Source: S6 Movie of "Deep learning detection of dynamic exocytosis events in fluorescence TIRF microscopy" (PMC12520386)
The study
The authors adapt a neural network to find exocytosis events (fusion of intracellular vesicles with the plasma membrane) in time-lapse TIRF movies of cultured human cells, and compare it with manual annotation and with other detection methods.

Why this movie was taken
It is a representative example of a second cargo, used to test detection on a reporter other than the VAMP7-pHluorin used for training. One living RPE-1 cell (human retinal pigment epithelial line), with no drug treatment stated, is transfected with CD63-pHluorin (shown in green). CD63 is a tetraspanin used as a marker of multivesicular body secretion; pHluorin is pH-sensitive, quenched in acidic compartments and fluorescent at neutral pH. The cell is spread on a fibronectin-coated, ring-shaped micropattern 37 µm in diameter. TIRF shows only fluorescence close to the glass. Single panel; the printed clock (minute:second) runs from 00:00 to 01:00 over 121 frames, so about 0.5 s per frame (the methods give a nominal 0.3 s). Scale bar 10 µm.

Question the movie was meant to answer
What does the CD63-pHluorin signal look like at the base of the cell, and where, when and how does it change over time?

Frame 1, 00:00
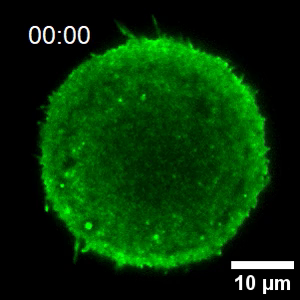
This RPE-1 cell lies flat on an adhesive fibronectin ring, filling a disc about 36 µm across, and its basal membrane already carries surface CD63. From other work, CD63 sits mainly in late endosomes and multivesicular bodies (MVBs), on both their limiting membrane and the small vesicles inside. The pHluorin tag faces the acidic lumen, where it is quenched. When SNAREs fuse an MVB with the plasma membrane, protons escape, the tag brightens within a fraction of a second, and CD63 can then diffuse into the plasma membrane while the internal vesicles are released as exosomes. The movie asks where and when such flashes occur at the base.

At this moment most of the signal is a diffuse, grainy pool, probably CD63 delivered by earlier fusions. It is strongest in a rim along the cell edge and continues into a few thin protrusions, filopodia or retraction fibres, so their membrane carries CD63 too. The dim centre probably reflects membrane lifted from the glass where fibronectin is missing, though less CD63 there is possible. Scattered puncta, mostly between centre and rim, include one especially bright spot near the edge. A single frame cannot separate fresh fusions from tetraspanin clusters, not-yet-acidified endosomes or exosomes held at the surface.

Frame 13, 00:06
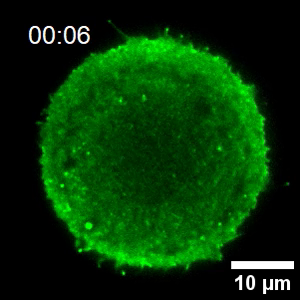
The cell is already sending CD63 to its basal surface when the movie opens. The bright punctum just inside the lower rim at 00:00 has turned, half a second later, into a dim, wider patch around a small leftover dot, and it is lost by 00:01. That is the end of a fusion as expected: CD63 leaves the vesicle and dilutes in the plasma membrane. Only its onset is missing. Brief puncta follow inside the upper-right rim and at the left border of the dim centre at 00:02, and between the centre and the lower rim at 00:05. Each is compact for one frame and leaves a faint, wider haze, so they are probable fusions. At 00:06 a new punctum appears between centre and right rim, still untested.

The brightest spot near the lower-left edge, about 1 µm across, neither moves nor dims in 6 s, which argues against a fresh fusion with rapid spreading. It is more likely a stable CD63 cluster, held exosomes or a near-neutral compartment.

At the edge, the lower-left protrusion shortens and bends beside its neighbour, and an upper one thins to a strand, probably through actin remodelling. A dot outside the right edge, visible from about 00:04, could be a filopodium tip or a shed vesicle.

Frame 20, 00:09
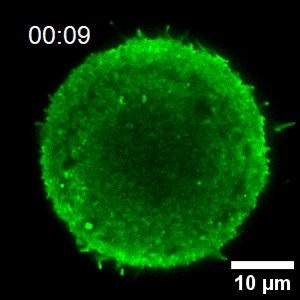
The cell completes the exocytic event that began at 00:06 between centre and right rim. Half a second after it appears, the CD63 punctum has widened from about 0.6 to 1.3 µm while its peak falls by more than half and its total signal does not drop; by 00:07 it is a faint haze. Signal that spreads without being lost is what CD63 entering the plasma membrane predicts; re-acidification or retreat of the vesicle would dim it without widening. Events marked as exocytosis in this study's VAMP7-pHluorin movie brighten and widen in the same way. Another punctum, lower and nearer the centre, appears at 00:09 and is a new candidate. The bright lower-left spot persists unchanged, strengthening the case for a stable structure.

Beyond the right edge, a CD63-bearing rod about 3 µm long appears within about half a second at 00:08 and is still there at 00:09. Elongating filopodia in other cells advance at a median of about 0.16 µm/s (PMC11527427), so a pre-existing filopodium or fibre probably dropped into the TIRF field, its link to the cell lying higher. A dot above it brightens, perhaps another tip approaching the glass, while the earlier outside dot nearly vanishes, probably by lifting or drifting away.

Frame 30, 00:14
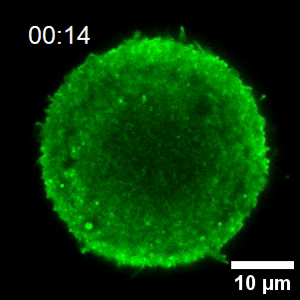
The cell continues to make brief CD63 flashes at its base while its whole surface signal creeps upward, about 8% above the start by 00:14. The 00:09 candidate becomes only a faint, wider haze at 00:10, and a punctum in the dim centre that appears at 00:11 dims within half a second and is lost by 00:12. Another inside the upper rim fades between 00:10 and 00:11. All are short enough for fusion followed by CD63 spreading, but the halos are too faint to prove it. On the left, between centre and rim, a punctum seen at 00:12 is about 1 µm away at 00:13, then disappears by 00:14. If it is one object, it is probably a near-neutral endosome being transported rather than a fusion site; two separate flashes are possible. The bright lower-left spot and the pair in the upper cell stay put, as stable structures would, and a new compact punctum near the bright spot at 00:14 remains to be tested.

The rod beyond the right edge shrinks to a dot by 00:12–00:13 and is lost by 00:14. This fits a flexible filopodium or fibre lifting out of the TIRF field, though retraction could contribute.

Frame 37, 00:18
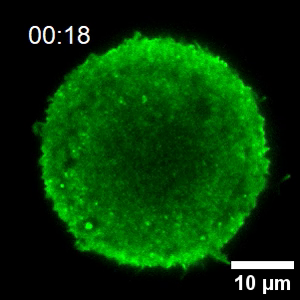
The cell delivers CD63 to its base in a clearly resolved event at the lower-right border of the dim centre. A compact punctum appears there at 00:16, brightens and widens to about 1 µm half a second later, and at 00:17 spreads through 1.7 to nearly 3 µm while fading into the surface signal. This order, brightening then widening, is expected when an acidic vesicle opens, its lumen neutralises and CD63 diffuses outward; a vesicle merely approaching the glass would not keep widening as it dims. Just before, at 00:15, a patch about 1.5 µm wide lights up within one frame inside the lower rim, right of the bottom, and melts away over the next second. It is probably another fusion whose compact onset fell between frames. A punctum at the edge of the dim centre, also at 00:15, fades with little widening and is a weaker candidate. The bright lower-left spot still neither spreads nor moves.

Protrusions keep turning over: the upper one disappears after 00:16, one at the left edge curls into a loop, and one below the cell extends and then fades. Beyond the right edge a dot reappears by 00:15 close to where the first outside dot lay, about 8 µm from the lost rod, and becomes a short rod by 00:18. A flexible protrusion re-entering the TIRF field is likely.

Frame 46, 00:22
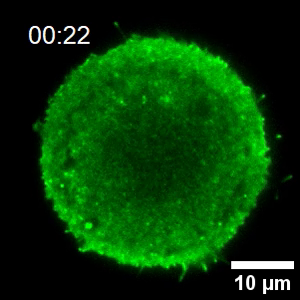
The cell gives a particularly bright, well-resolved CD63 exocytic event. At the upper border of the dim centre, right of the stable pair, a compact punctum appears late in 00:21 and stays small for about a second. At 00:22 it then opens into a grainy patch about 1.5–2 µm wide, and its total signal rises about threefold in that step. Such a rise and widening fit a fusing compartment whose lumen neutralises, unquenching pHluorin, and whose membrane flattens into the TIRF field before CD63 diffuses outward. An endosome merely approaching the glass should not widen this way. Whether the compartment is an MVB is less certain: in HeLa cells CD63-pHluorin MVB fusions glow for about 107 s on average, against about 2 s for the membrane cargo VAMP2 (PMC5839777), so CD63 carried in the vesicle's outer membrane explains brief, spreading events best. Exosome release cannot be seen directly. A compact punctum toward the lower right at 00:19 fades over about 2 s with little widening and is a weaker candidate. The neighbouring pair and the bright lower-left spot do not spread.

At the edge, a thin protrusion with a bright tip appears at the top by 00:20 and persists, and others become visible below as the lower-right one fades. Actin-driven growth or entry into the TIRF field could explain these changes.

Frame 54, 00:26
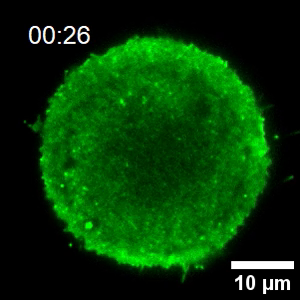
The cell finishes the exocytic event of 00:22 and soon makes others. The spread patch widens further, to about 2.3 µm, during 00:23 and then merges into the surrounding surface signal; continued spreading explains this better than re-acidification, which need not widen the signal. Also at 00:23 a compact punctum lights up between the dim centre and the lower rim, left of the bottom. It dims and broadens through 00:24 to a grainy patch about 2 µm wide at 00:25, with no early loss of total signal, so this is a second resolved fusion in which CD63 spreads into the membrane.

At 00:25 a blurred spot about 1 µm wide lights up 1.3 µm from the 00:22 site, beside the stable pair, and leaves at most a faint haze. It is probably another fusion, but two nearby events do not establish a hotspot. A punctum just above it persists from 00:24, so it looks more like a docked compartment or a cluster. Another, close to the pair's left member, is new at 00:26 and untested. The bright lower-left spot is unchanged.

Protrusions keep turning over: the top one is lost by 00:24, a short one with a bright tip becomes visible at the upper left, and the left-edge loop puts out a thin strand by 00:26. Actin remodelling or movement through the TIRF field could explain each.

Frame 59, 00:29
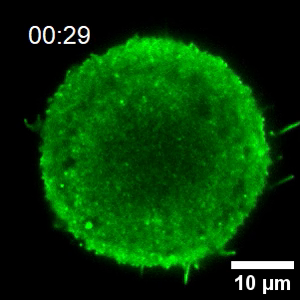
The cell makes two CD63 exocytic events in quick succession. The punctum close to the left member of the upper pair, new at 00:26, opens into a brighter, broader patch at 00:27 and fades into the surface by 00:28, as CD63 leaving a fused vesicle should. The second event lies between the dim centre and the lower rim, where two puncta about 1 µm apart appear late in 00:27. At 00:28 the right one becomes a brighter, blurred patch, which then widens to roughly 2 µm, dims and breaks into grains, still visible at 00:29. Its total signal grows about twofold as it opens, which fits a lumen neutralising and a vesicle flattening into the plasma membrane. The remaining grains could be CD63 slowed in tetraspanin-rich domains, or exosomes held at the site. The left punctum stays compact, so it may be a docked near-neutral compartment or a surface cluster; a second fusion without spreading cannot be excluded.

The bright lower-left spot persists. A lower-right protrusion becomes clear at 00:28, and the rods beyond the right edge lengthen, through growth or settling into the TIRF field.

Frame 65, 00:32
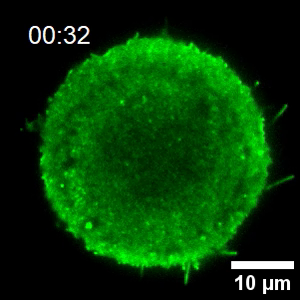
The cell makes another exocytic CD63 event, this time on the lower left, between the dim centre and the rim and above the stable bright spot. At 00:30 a bright, compact patch appears among pre-existing puncta. Half a second later it has dimmed and broadened into a grainy area 2–3 µm long, still faintly visible at 00:32. As before, this fits an MVB neutralising its lumen and passing CD63 into the plasma membrane; the older puncta there blur how much of the grain is new. The patch from 00:28 has meanwhile faded almost completely, as dilution by diffusion predicts. New puncta inside the right rim and toward the lower right at 00:32 are untested.

Beyond the right edge, the lower rod now clearly joins the cell while its tip stays put, so its base probably settled into the TIRF field rather than its tip growing. The upper rod is replaced within one frame by a steeper one, probably the same flexible protrusion swinging, though a different one is possible.

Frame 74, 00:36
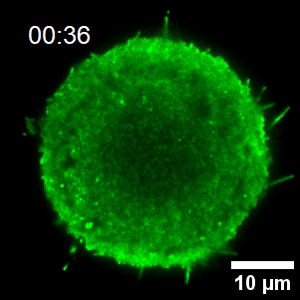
The cell shows no CD63 event that spreads in these four seconds, so exocytosis comes unevenly. A bright punctum appears at 00:32 in the upper left, between centre and rim, and dims over about 1.5 s without widening. It therefore behaves like a compartment approaching and leaving the glass, or re-acidifying, rather than one emptying into the membrane. Near the upper pair, a small punctum below the right member at 00:33–00:34 also weakens without widening. Of the untested 00:32 puncta, the one inside the right rim is lost with no spreading seen, while the lower-right one persists, as a cluster or docked compartment might. A new dot above the bright lower-left spot lasts from 00:34. At 00:36, just as the interval ends, a compact punctum lights up at the lower-left border of the dim centre and is an untested fusion candidate. The bright spot becomes slightly oblong but does not disperse, perhaps because it contains two close structures.

The edge changes more. A dot appears outside the lower-left rim at 00:34, and by 00:36 a broken line of dots reaches about 5 µm outward. Its outer part appears within about a second, too fast for usual filopodial growth, so a bent fibre probably touches the TIRF field at several points; shed vesicles are possible. The top strand brightens and several upper-right protrusions become visible, probably through similar settling, with growth possible.

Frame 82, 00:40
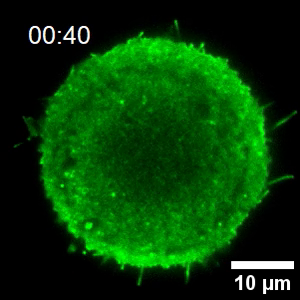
The cell resumes CD63 exocytosis at the lower-left border of the dim centre. The punctum that lit up there at 00:36 has, by 00:37, become a dimmer patch about 1.5 µm wide; it broadens slightly more and fades by 00:38–00:39. Its total signal is not lost as it widens, so CD63 has probably passed into the plasma membrane. A second punctum appears at 00:37 about 3.5 µm away along the same border. It stays compact, in place and nearly constant for about 3 s. CD63 released freely into the plasma membrane should have spread by then, so at this stage it could be a docked compartment with some neutral lumen, a surface cluster or exosomes held at the site; at 00:40 it brightens and starts to widen slightly. Grains near the left rim stand out more at 00:40 and remain untested, while the bright lower-left spot and the lower-right punctum persist.

The protrusions change too. At the top, a second strand becomes visible beside the first by 00:38; the two coexist before the original fades, so this is not one strand swinging across. The lower-left line loses its outer dots and two upper-right protrusions vanish, through lifting or retraction. A strand below the cell extends by about 1 µm, possibly by actin-driven growth, though settling toward the glass could contribute.

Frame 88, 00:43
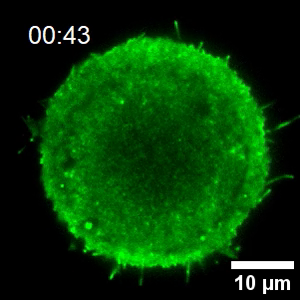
The cell completes two CD63 exocytic events. The punctum at the lower-left border of the dim centre, compact since 00:37, opens at 00:41 into a patch over 1 µm wide, which spreads past 2 µm and fades during the next second. Its total signal rises several-fold over the waiting level, so most of its CD63 was hidden until then, either quenched by acid or too far above the glass. A vesicle waiting at the membrane with a partly acidic lumen fits this well; a narrow pore held open for about 4 s is possible if the vesicle stood high in the TIRF field and then flattened.

Toward the lower right, a second punctum appears and brightens at 00:42, then at 00:43 widens beyond 1.5 µm and fades while its total signal still grows. This too is what CD63 entering the plasma membrane predicts. At 00:43 a grainy patch lights up inside the right rim within one frame and is untested. The bright lower-left spot persists.

Below the cell, a new protrusion becomes visible from 00:41, and the upper right rod now reaches the edge, through growth or settling into the TIRF field.

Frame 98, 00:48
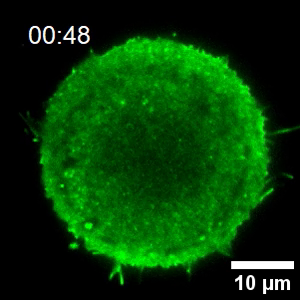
The cell begins no clearly spreading new CD63 event in these five seconds, another pause in its uneven exocytosis. The patch that lit up inside the right rim at 00:43 flattens by 00:44: its peak falls to about a quarter while its outer part hardly dims, and it then fades into the surrounding signal. That fits CD63 spreading after a fusion, although neighbouring puncta blur the measurement and the compact onset was not caught. A brief flash at the lower left at 00:47 leaves only a faint haze and is a weak candidate. The right member of the upper pair is much dimmer than at the start, with a faint neighbour below, so it is slowly losing CD63, re-acidifying or leaving the glass. The left member, the bright lower-left spot and the lower-right punctum persist.

The lower right rod loses its middle and base while its tip stays put, reversing the 00:32 change; this supports a flexible protrusion bending through the TIRF field. The top strand is reduced to a dot by 00:48, and below the cell a second branch makes one protrusion look forked from 00:47. Outside the lower-left rim a dim spot brightens, perhaps a folded protrusion approaching the glass or a shed vesicle.

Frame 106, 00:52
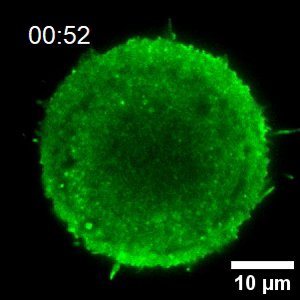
The cell resumes CD63 exocytosis with a well-resolved event between the dim centre and the lower rim. A compact punctum lights up at 00:50 where nothing stood out before, becomes a broader, grainy patch by 00:51, and by 00:52 is a faint area roughly 2–3 µm wide. This again fits an MVB neutralising its lumen and CD63 diffusing away. A small dot about 2 µm to its left appears at 00:51 and fades without widening, so it could be a second fusion or a CD63 cluster.

Near the lower-left border of the centre, a dimmer patch is already broad at 00:50, spreads further and fades. It is probably another fusion whose compact onset fell between frames. The bright lower-left spot stays compact throughout.

At the top, a strand reappears above the remaining dot, supporting re-entry into the TIRF field. Below the cell, the fork loses its right branch, and the spot outside the lower-left rim fades, probably by lifting or retraction.

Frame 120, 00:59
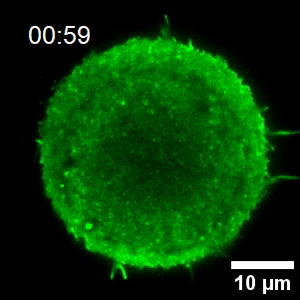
The cell ends the minute in another pause, with no clear new event in which CD63 brightens and then spreads. The 00:50 patch above the lower rim breaks into faint grains by 00:53 and has merged into the surface pool by 00:55, as dilution by diffusion predicts. A faint patch there at 00:56 is gone by 00:57, and a broader grainy one appears at 00:59; neither has a resolved onset. Between the upper-right rim and the centre, a compact dot appears at 00:54, moves about 1.5 µm in 2 s and vanishes after 00:56 without spreading, so it is probably a near-neutral carrier being transported. The bright lower-left spot has stayed compact throughout.

Across the movie, the clearest fusions lay between the dim centre and the rim or at the centre's border, though membrane lifted from the glass could hide events in the centre. The surface signal rose by about 17% until 00:40 and then slipped back by a few percent. The fusions seen are too small to explain this, each adding at most about 0.2% of the pool; the membrane settling closer to the glass, a focus change, or CD63 arriving by unseen routes could.

Below the cell, the fork's right branch returns by 00:57, while the lower right rod rejoins the edge by 00:58, supporting flexible protrusions re-entering the TIRF field, with growth possible.

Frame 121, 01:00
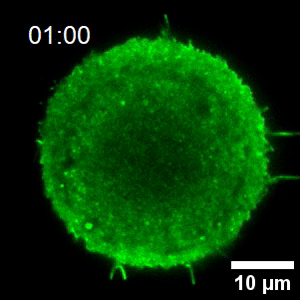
The cell ends the movie still in a pause, with no new CD63 event that brightens and then spreads. The grainy patch above the lower rim at 00:59 is weaker at 01:00, as diluting CD63 would be, but its onset was never resolved, so it stays only a possible fusion. The bright lower-left spot and the left member of the upper pair remain compact and in place. Free CD63 would have dispersed over a minute, so these are probably clusters, held exosomes or near-neutral compartments. The surface pool does not visibly change in this last interval.

The clearest change is below the cell, where the right-hand protrusion, faint at 00:59, now shows as a continuous strand about 3 µm long. That is too fast for usual actin-driven filopodial growth, so an existing protrusion probably settled back into the TIRF field; a similar strand was visible there at 00:55–00:58. The forked one and both rods beyond the right edge hold their positions.

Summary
This RPE-1 cell sends CD63 from acidic compartments to its basal membrane by frequent but unevenly spaced fusions. In each clear event a compact punctum or patch lights up as pHluorin is unquenched, widens to about 2–3 µm and fades within 1–3 s as CD63 diffuses away. At least eleven such onsets are resolved, at about 00:06, 00:16, 00:21–00:22, 00:23, 00:26, 00:27–00:28, 00:30, 00:36, 00:40–00:41, 00:42 and 00:50, and one fusion was already ending at 00:00. Others at 00:02, 00:05, 00:15, 00:25, 00:43 and a second at 00:50 are probable. Pauses in clear events came at about 00:31–00:35, 00:44–00:49 and after 00:52. The grainy surface pool, strongest at the edge, brightened by about 17% up to 00:40 and then slipped back a little. Each fusion adds at most about 0.2% of it, so something else, such as membrane settling toward the glass or a focus change, must contribute. Several compact spots persisted, while CD63-bearing protrusions kept appearing, bending and vanishing.

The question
The movie answers this well for one cell. CD63 at the base appears as a broad surface pool, persistent puncta, and brief flashes, many of which spread and fade. The spreading events lie between the dim centre and rim, or at the centre's border. Their widening, without early loss of total signal, supports exocytosis, and events marked as exocytosis in the study's VAMP7-pHluorin movie behave in the same way. The widening corresponds to roughly 0.1–0.6 µm²/s, overlapping freely moving CD9 and CD81 in other cells (0.25 and 0.15 µm²/s, PMC8395132). Which compartment fuses is less certain. In HeLa cells, CD63-pHluorin MVB fusions stay bright for about 107 s on average (PMC5839777), so these brief events mainly report CD63 in the vesicle's outer membrane, and exosome release was not seen. One cell and one minute cannot establish a general rate or hotspots. Some one-frame flashes (such as 00:11) remain ambiguous, and centre events could be missed where membrane is lifted.

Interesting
First, the punctum at the lower-left border of the centre waited, compact, for about 4 s before spreading, and its total signal then rose several-fold. A docked, partly acidic vesicle fits well; a narrow pore is possible, because signal also rose at opening in events without a long wait. I am confident of the delay, less of its cause. A brief acidic wash during the wait would quench an open compartment but spare a sealed one; faster imaging would help.

Second, the bright lower-left spot, about 1 µm across, did not disperse for a minute, while fusing CD63 did so within seconds. It may be exosomes held after an earlier MVB fusion, a tetraspanin cluster or a near-neutral compartment. Acid quenching, photobleaching recovery and correlative electron microscopy could separate these.

Third, CD63-bearing protrusions extend beyond the pattern. Rods several micrometres long appeared within half a second, whereas elongating filopodia in other cells advance at a median of about 0.16 µm/s (PMC11527427), so bending through the TIRF field is likely, though growth may contribute. Imaging actin and a membrane marker in three dimensions would test this and show whether CD63 is enriched there.

